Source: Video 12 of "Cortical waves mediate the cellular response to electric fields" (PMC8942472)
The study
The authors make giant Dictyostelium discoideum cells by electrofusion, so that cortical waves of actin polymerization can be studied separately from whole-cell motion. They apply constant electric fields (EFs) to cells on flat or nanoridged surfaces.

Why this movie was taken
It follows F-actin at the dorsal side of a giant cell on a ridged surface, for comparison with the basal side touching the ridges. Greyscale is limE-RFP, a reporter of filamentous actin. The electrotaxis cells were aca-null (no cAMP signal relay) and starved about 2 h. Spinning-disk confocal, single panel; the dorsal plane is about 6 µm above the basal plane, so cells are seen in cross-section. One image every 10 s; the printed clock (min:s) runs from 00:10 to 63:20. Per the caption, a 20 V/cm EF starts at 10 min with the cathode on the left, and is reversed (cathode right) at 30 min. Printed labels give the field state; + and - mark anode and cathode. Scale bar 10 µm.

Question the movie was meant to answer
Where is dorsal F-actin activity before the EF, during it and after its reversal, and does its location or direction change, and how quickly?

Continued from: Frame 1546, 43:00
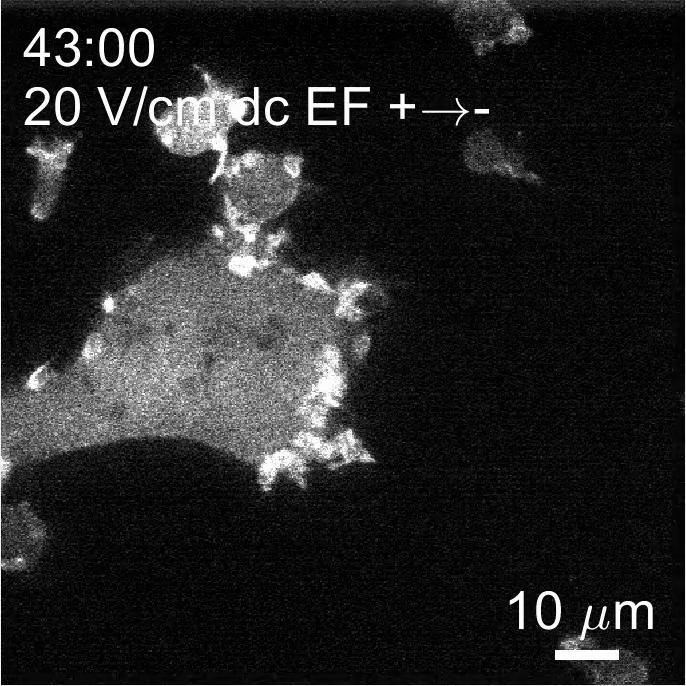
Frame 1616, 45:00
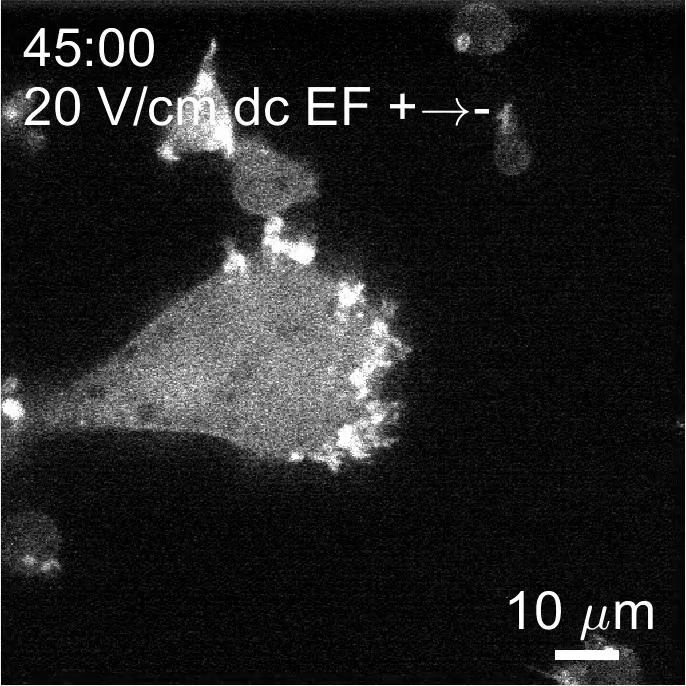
The giant cell is now a fan-shaped polarized unit, with one broad front toward the new cathode and a narrowing tail behind. A gap still separates the upper and lower limE-RFP clusters at 43:40–44:00. The upper cluster then opens into a mesh, and by 44:40–45:00 F-actin lines a nearly continuous arc about 30 µm long. The lagging middle advances roughly 7 µm and the leading tip 3–4 µm, as expected if bursts spread or re-ignite into the gap.

The upper anode flank's last patches shrink and vanish by about 44:20; its edge then becomes straight and sinks inward by several micrometres. Suppression of the visible rear is therefore complete about 14 min after reversal. The tail roughly halves in width, probably through contraction or de-adhesion. A bright spot at its visible end may be residual firing or another cell.

The contacting neighbour loses its F-actin spots by 45:00 while the giant cell's adjacent ruffles persist; they remain separate.

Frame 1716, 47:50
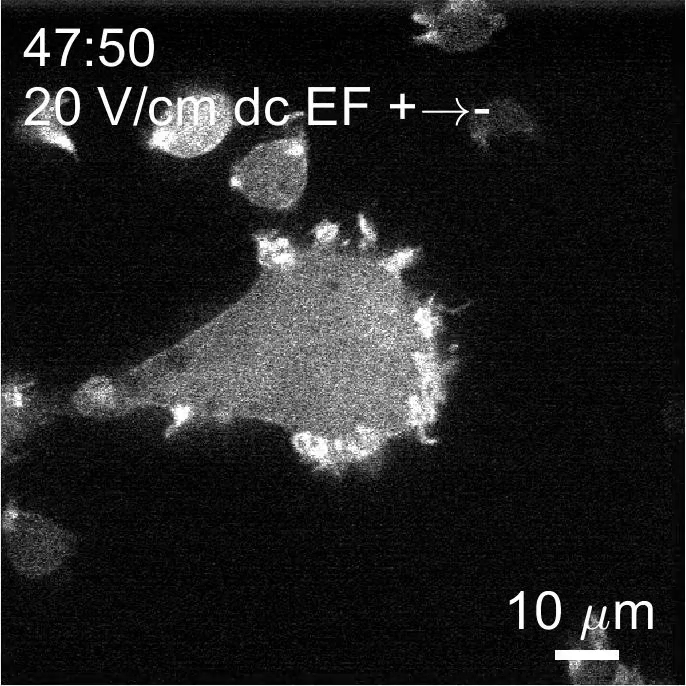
The giant cell keeps migrating toward the new cathode, in a burst followed by consolidation. Bursts at the middle front fuse by 45:30 into a dense limE-RFP mass that drives out a narrow protrusion; its tip gains about 13 µm by 46:20 and also touches down in the basal plane. By 46:50 only a detached-looking remnant lies ahead in both planes, so the protrusion has withdrawn or thinned rather than merely left this plane, and the main edge then barely advances. The upper-middle front dims to a thin line by 47:10 before firing again by 47:50, consistent with local refractoriness and recovery while the directional bias persists.

The thick part of the tail shortens and tapers, so that its end in this plane lies within view by about 47:00. The companion basal movie shows a thinner strand still running on from it to the edge of the view, dimming as contact with the substrate is probably lost. A new F-actin ruffle on the tail's lower flank at 47:50 shows that rear firing is strongly reduced, not abolished. The rounded object at the tail tip may be a bulb or another cell.

The contacting neighbour separates without fusing. Its F-actin rings on both anode and cathode sides, probably macropinocytic cups, again show no stable cathode bias.

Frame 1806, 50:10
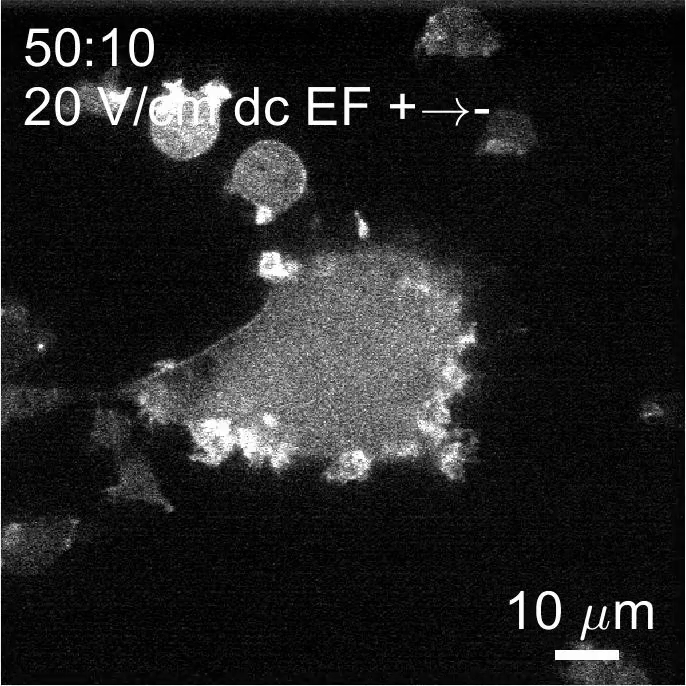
The giant cell is losing some of its polarity: dorsal actin bursts reignite along the lower rear flank while its front advances slowly. The single ruffle there multiplies into a row of limE-RFP patches by 49:00, joins into a band at 49:30, then becomes a dense mass at 49:50–50:10. This fills the hollow between tail and body, moving that edge outward about 5 µm. The rear half's share of dorsal patches rises from about 0.3 to 0.5 in some 2 min, and basal F-actin of the same cell spreads rearward over the same minutes, so both surfaces lose the bias together. With the field unchanged, rear excitability has probably recovered locally, so the field biases firing rather than forbidding it. The opposite rear flank stays smooth, with only a thin line of F-actin.

At the front, continuous F-actin reorganizes by 49:00 into rings about 3 µm across, probably macropinocytic cups. They hold position, then fade, while the edge gains only 3–4 µm. Upper-side patches also dwindle.

The tail shortens until about 49:00, flares with F-actin, then stalls. A dim small body separates from it, favouring a separate cell over a bulb.

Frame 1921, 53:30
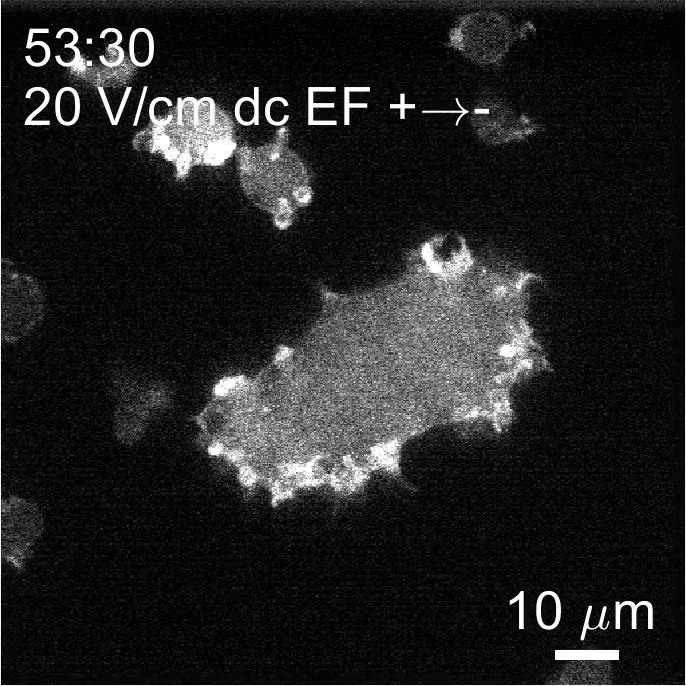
The giant cell keeps translocating toward the cathode even though its dorsal actin is no longer confined to the front. The front gains about 11 µm, faster after 51:50, and the tail comes in by a similar amount, mostly in a snap around 51:20 that suggests release of adhesion. The narrow tail then becomes a blunt rear. New limE-RFP patches also ignite on its previously quiet upper flank and beads line its end by 53:30, so front and rear halves now hold about equal patch area. Net movement therefore does not require a silent dorsal rear. Nor is a basal front of F-actin keeping the direction, because the companion basal movie shows F-actin spread from front to rear as well; adhesion or contraction differences may do so.

Along the lower side, bursts form a nearly continuous belt by 51:20, then die out between front and rear. That stretch becomes smooth and sinks inward, while the clusters either side re-fire, consistent with local refractoriness. At the upper front corner, a small protrusion becomes an F-actin-walled ring nearly 8 µm across with a dark centre, probably a macropinocytic cup.

The dim body touches the tail, then separates again by 53:30, supporting a separate cell.

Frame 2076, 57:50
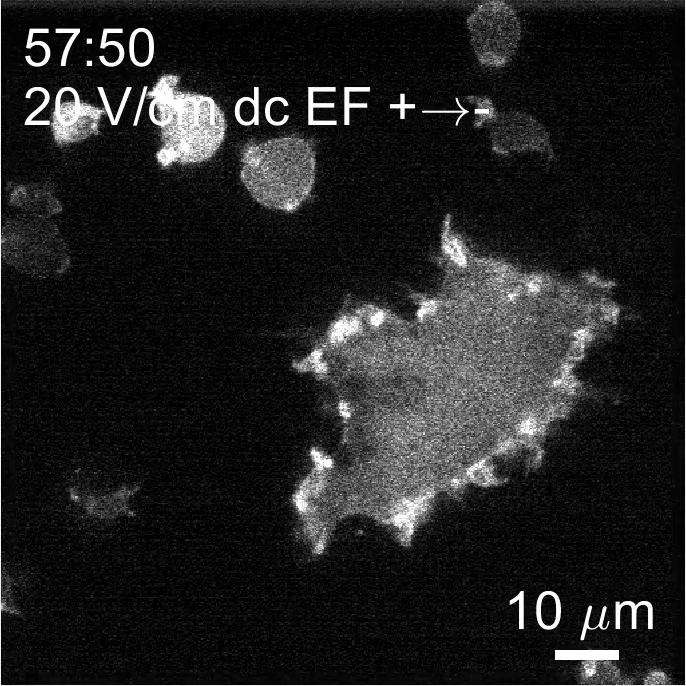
The giant cell keeps translocating toward the cathode, though dorsal actin bursts still occur on every side. Its front gains about 11 µm by 55:40, then its tip makes little further net progress, while the middle of the rear keeps sinking in, by more than 20 µm overall. The two rear corners lag, leaving a concave edge between F-actin-rich horns. The middle keeps only thin limE-RFP with a few small beads, so contraction or de-adhesion probably acts there while bursts re-fire, or adhesion persists, at the corners.

Bursts on both flanks appear, merge and die out: the upper front builds a row of ruffles by 55:40 that thins to one spike and small patches by 57:50, as patches line the lower cathode-facing edge. The field therefore still biases movement more than dorsal firing.

The large ring is gone by 54:10; no obvious vesicle remains, so closure is unproven. The dim body stays behind, confirming a separate cell.

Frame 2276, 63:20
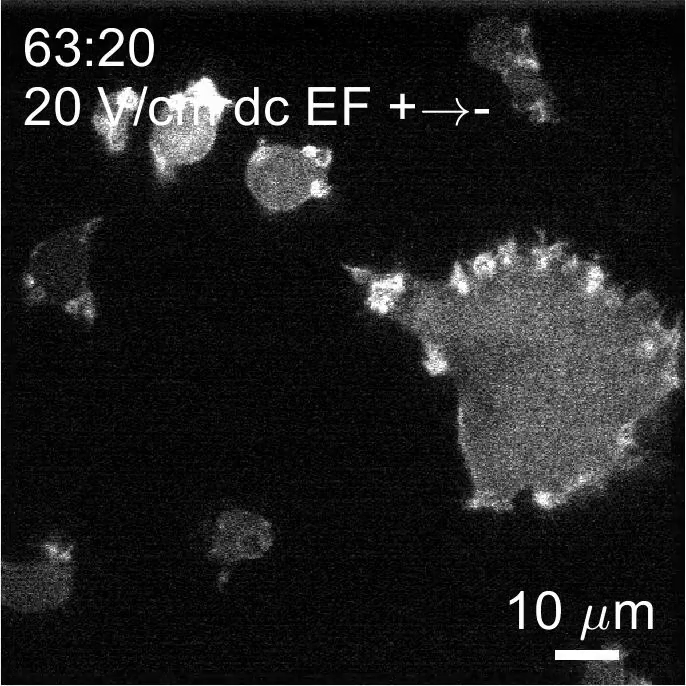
The giant cell keeps moving toward the cathode and finally frees its rear, though dorsal actin still fires on both flanks. The middle of the rear retracts steadily, by about 18 µm, while the F-actin-rich corners hold until 60:30 and bound a deep, rounded notch. The lower corner then comes in by more than 20 µm in under 3 min, flattening the notch. Release of adhesion under continuing contraction probably explains this; by 63:20 that edge is smooth with only thin limE-RFP. The upper corner lags as a bright horn, so detachment is uneven.

The front gains roughly 10 µm and reaches the edge of the view. Lower-side bursts form a near-continuous belt by 61:30, then thin, while small ring-like ruffles or cups line the upper flank. Reversal has therefore redirected movement more durably than dorsal firing.

The dim cell, probably the one left behind, travels about 20 µm cathode-ward, whereas the nearest neighbour keeps switching its F-actin sides. Small cells thus respond unevenly.

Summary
The giant cell's dorsal cortex behaves as an excitable system: limE-RFP-marked F-actin bursts ignite, merge and fade, probably leaving locally refractory cortex. The electric field biases where they recur and which way the cell moves. Without a field (00:10) bursts surround the cell. The printed label shows the field on from 05:00, earlier than the caption's 10 min. The cell first extends a lobe toward the cathode (12:00–15:50), then loses bursts on its anode side from about 16:00–18:20, while the cathode side keeps firing. By 25:50 its anode rim is nearly quiet and retracting, probably through contraction or adhesion release. After reversal (label flips at 30:00), old polarity briefly persists and the drift stops at about 32:00. The old rear fires by 32:10, leaving the cell bipolar at 34:50, and bursts form a connected new front by 38:30. The old front is mostly quiet by 43:00–45:00, when the cell is fan-shaped. From about 48:00 bursts return to its flanks and rear, yet it keeps moving toward the new cathode until 63:20.

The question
Largely answered for this cell. Before the field, dorsal activity has no single front (00:10). During it, activity favours the cathode side, clearly by 18:20–19:50, about 13–15 min after the labelled onset, and the bias strengthens to 28:10–29:10. It arises by loss at the anode: patch area in that third falls from about 75 to 25 µm², while the cathode third stays near 60–80 µm². After reversal, new-cathode bursts appear in about 2 min (32:10), a band in about 8 min (38:30), and old-front suppression in about 13–14 min (43:00–45:00). Small Dictyostelium cells shift F-actin to the new side in about 4 min (PMC7500600), so this giant cell turns slowly. From 50:10 dorsal patches are again shared about equally between front and rear halves. The companion basal movie follows the same cell: basal F-actin shifts and loses its bias over broadly similar minutes, so the dorsal response tracks the basal one. Individual wave direction is not resolved; patches mostly appear, merge and fade. One cell, focus steps at 05:10, 26:00 and 30:10, cortex outside the view from about 32:00 to 46:20, and the onset-time mismatch limit the timing.

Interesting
1. Late in the movie, movement stays cathode-directed while dorsal bursts return to flanks and rear (50:10–63:20). Basal F-actin also spreads to the rear in the companion movie from about 50:00, so a basal actin front does not simply steer the cell. Uneven adhesion, myosin contraction or the direction of wave travel could. The mismatch is clear, the cause speculative. Measure traction and wave direction with myosin II, and inhibit myosin.

2. The cell turns by building a second front before dismantling the first (32:10–45:00), whereas at field onset it only quiets one side. New activation and distant inhibition may therefore be separable, and residual signalling may sustain the old front. Weakly polarized small cells also reverse by extending a new front (PMC7500600). I am fairly confident of the order in this cell. Image Ras and PIP3 reporters through reversal in many cells, varying the first field's duration.

3. F-actin-rich rear corners hold while the rear's middle retracts; one then releases abruptly (55:40–63:20). In the companion basal movie the corners keep ridge-aligned F-actin near the substrate after the middle has withdrawn. Corner actin may accompany persistent adhesion, or mark bursts resisting retraction. The geometry is clear; adhesion is a guess. Image adhesion markers, use interference reflection to map contact, and compare talin-deficient cells.

